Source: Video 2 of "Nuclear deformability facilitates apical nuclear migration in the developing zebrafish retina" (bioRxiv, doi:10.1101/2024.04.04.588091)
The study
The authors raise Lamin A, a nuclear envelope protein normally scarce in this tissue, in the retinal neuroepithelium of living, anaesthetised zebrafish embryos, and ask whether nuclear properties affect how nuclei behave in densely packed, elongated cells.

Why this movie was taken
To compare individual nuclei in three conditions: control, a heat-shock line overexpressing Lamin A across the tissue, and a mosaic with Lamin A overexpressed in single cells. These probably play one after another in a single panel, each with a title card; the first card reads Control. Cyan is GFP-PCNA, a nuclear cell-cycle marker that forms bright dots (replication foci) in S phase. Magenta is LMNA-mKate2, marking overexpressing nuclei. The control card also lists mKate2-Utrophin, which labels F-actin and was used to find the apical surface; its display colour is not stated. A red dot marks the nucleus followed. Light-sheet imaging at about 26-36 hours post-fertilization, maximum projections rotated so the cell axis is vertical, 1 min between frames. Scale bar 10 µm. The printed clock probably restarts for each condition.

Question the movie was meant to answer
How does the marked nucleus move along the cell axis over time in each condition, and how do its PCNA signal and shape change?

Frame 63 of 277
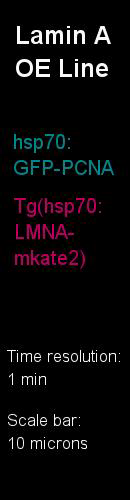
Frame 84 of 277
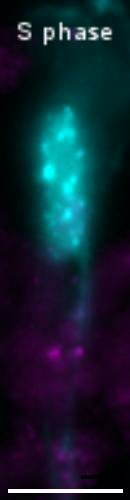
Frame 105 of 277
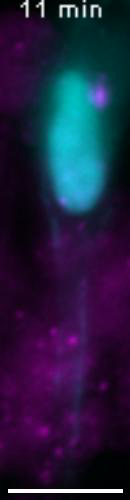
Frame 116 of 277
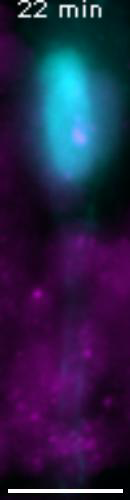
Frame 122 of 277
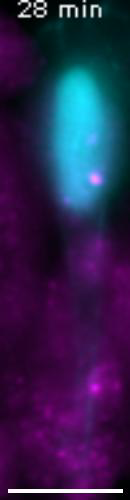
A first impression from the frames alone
Short lag between the last apical advance and envelope breakdown, despite about 45 min difference in G2 length. Seen: the control tip reaches the actin-rich surface by about 21 min and its base by 24 min, and PCNA disperses at 27-28 min. The tissue-wide Lamin A nucleus reaches its most apical point at about 66 min and loses nuclear PCNA by 72 min. The mosaic nucleus ends its last clear climb at about 69 min and loses nuclear PCNA by 74 min. The lag is therefore only about 3-6 min while the journey varies from about 24 to 69 min. Known: when apical migration is blocked in zebrafish neuroepithelia, cells can enter mitosis away from the surface, so arrival is not strictly required. Inference: mitotic entry in these cells may still wait for arrival (a position or mechanical cue), or late-G2 activity may drive both the final climb and breakdown. The alternative is that Lamin A lengthens G2 itself and the last climb simply follows the clock.

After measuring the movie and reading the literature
Nuclei break down soon after reaching the surface
In two of three example zebrafish retinal cells the nuclear envelope broke down within about 6 minutes of the nucleus settling near the tissue surface, but the source paper already measures this wait in many cells and finds it longer and very variable in stiffened tissue.

No causal test can be run here: the movies carry no CDK1 sensor and show no nucleus that fails to arrive. What follows is about timing only.

Retinal neuroepithelial nuclei move to the apical surface in G2 and divide there. The first reader saw that in three cells with very different G2 lengths, the envelope broke down 3-6 min after the last apical advance, and suggested that mitotic entry waits for arrival.

Breakdown times are right in 3 of 3: 27-28, 72 and 74 min. The short lag holds in 2 of 3. Control and mosaic nuclei settle within 2 um of their final level 5 min before the end, but the line nucleus does so 17 min before (10 min within 1 um). Taking the single most apical frame gives 1-5 min for the line, as the reader did, but shuffled tracks give 6 min or less in 87-100% of cases, so that measure is short by construction. The within-1-um lags of line and mosaic sit near the lower quartile of the shuffles, which leans mildly towards the reader.

In other movies, the control nucleus in control tissue waits about 5 min. Among three control nuclei in Lamin A tissue, one waits about 6-7 min (lower edge, within 2 um from about 42 min, breakdown at 49), one about 27, and one 23-34 depending on whether my criterion or the movie label is used; Figure 5B suggests a little over 15 for that one. In all, 4 of 7 lags are about 7 min or less and 3 of 7 are longer, all three in Lamin A tissue. A fixed countdown from arrival does not fit; arrival as a necessary gate is not excluded.

The paper had already measured this. Figure 5E-F gives medians near 6, 4 and 11 min for control, mosaic and line, and near 6 against 19 min for control nuclei in control or Lamin A tissue, with wide spread (read off the plot). Its text reports the delay in line and transplants, not in the mosaic; its Discussion says a longer G2 lets stiff nuclei arrive before mitotic entry; about 90% of mitoses stay apical. In chick neural tube, vinculin loss likewise slows migration and arrests G2 without ectopic mitoses, and that paper calls the direction of control controversial.

What is left is small: the paper does not plot lag against journey cell by cell, and one Video 3 pair hints that time since S phase also matters. The finding is partly right, partly definitional and already in the source paper.

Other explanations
These overlap and do not sum to one.
(1) Arrival as a permissive gate (necessary, not sufficient): about 0.45. For: about 90% of pH3 cells lie within 5 um of the surface in control and line (Fig 2F); in mosaic G2 lengthens without a longer wait (Figs 2D, 5E). Against: correlational; no stalled cell is shown.
(2) Arrival triggers a fixed 3-6 min countdown: about 0.05. For: 4 of 7 short lags. Against: 3 of 7 long lags and the Fig 5 spread.
(3) Late-G2 activity drives both last climb and NEB: about 0.25. For: mosaic surge at 65-71 min. Against: line shows only slow drift after 51 min. Untested, no CDK1 readout.
(4) Lamin A lengthens G2 cell-autonomously and the climb follows the clock: about 0.1. Against: control cells in Lamin A tissue also have long G2 (mean 70.94 min).
(5) Display and analysis selected nuclei that arrived: contributes, about 0.6; Methods analyse migration until arrival. Untested.

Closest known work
Nearest: the source preprint (10.1101/2024.04.04.588091, opened) measures the same interval in the same conditions with many nuclei; what is left is only the absence of a cell-by-cell plot of lag against journey.
PMC10609122 (opened), chick neural tube: vinculin loss slows apical migration, arrests G2, no ectopic mitoses; says it is controversial whether migration controls the cycle. Same question, different species and perturbation.
PMC2791877 (opened), zebrafish retina: persistent G2 apical movement of 5-30 min before division; no Lamin A, no arrival-to-NEB lag in the passages read.
PMC11659106 (opened), mouse telencephalon: crowding slows apical migration; no NEB lag in the passages read.
PMC7342018: abstract only, Drosophila wing disc mechanics and mitotic nuclear dynamics.
PMC3822917: not available, not used.

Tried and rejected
Tip as arrival measure in line and mosaic: hits the clock and crop edge, so base and centroid used. Counting the control nucleus of Videos 3 and 4 twice: rejected, neighbours match. Automatic segmentation merged the touching nuclei in Video 3: in the Lamin A segment I used only the upper edge for the unmarked nucleus and the lower edge for the marked one (about 4.4 px/um); in the control segment the merged centroid was unusable and the 5 min comes from the frames and the Video 4 label. Fixed countdown: rejected by 3 of 7 nuclei and Fig 5. Video 5 not measured, only viewed. Residual drift was not re-corrected (the authors drift-corrected crops).

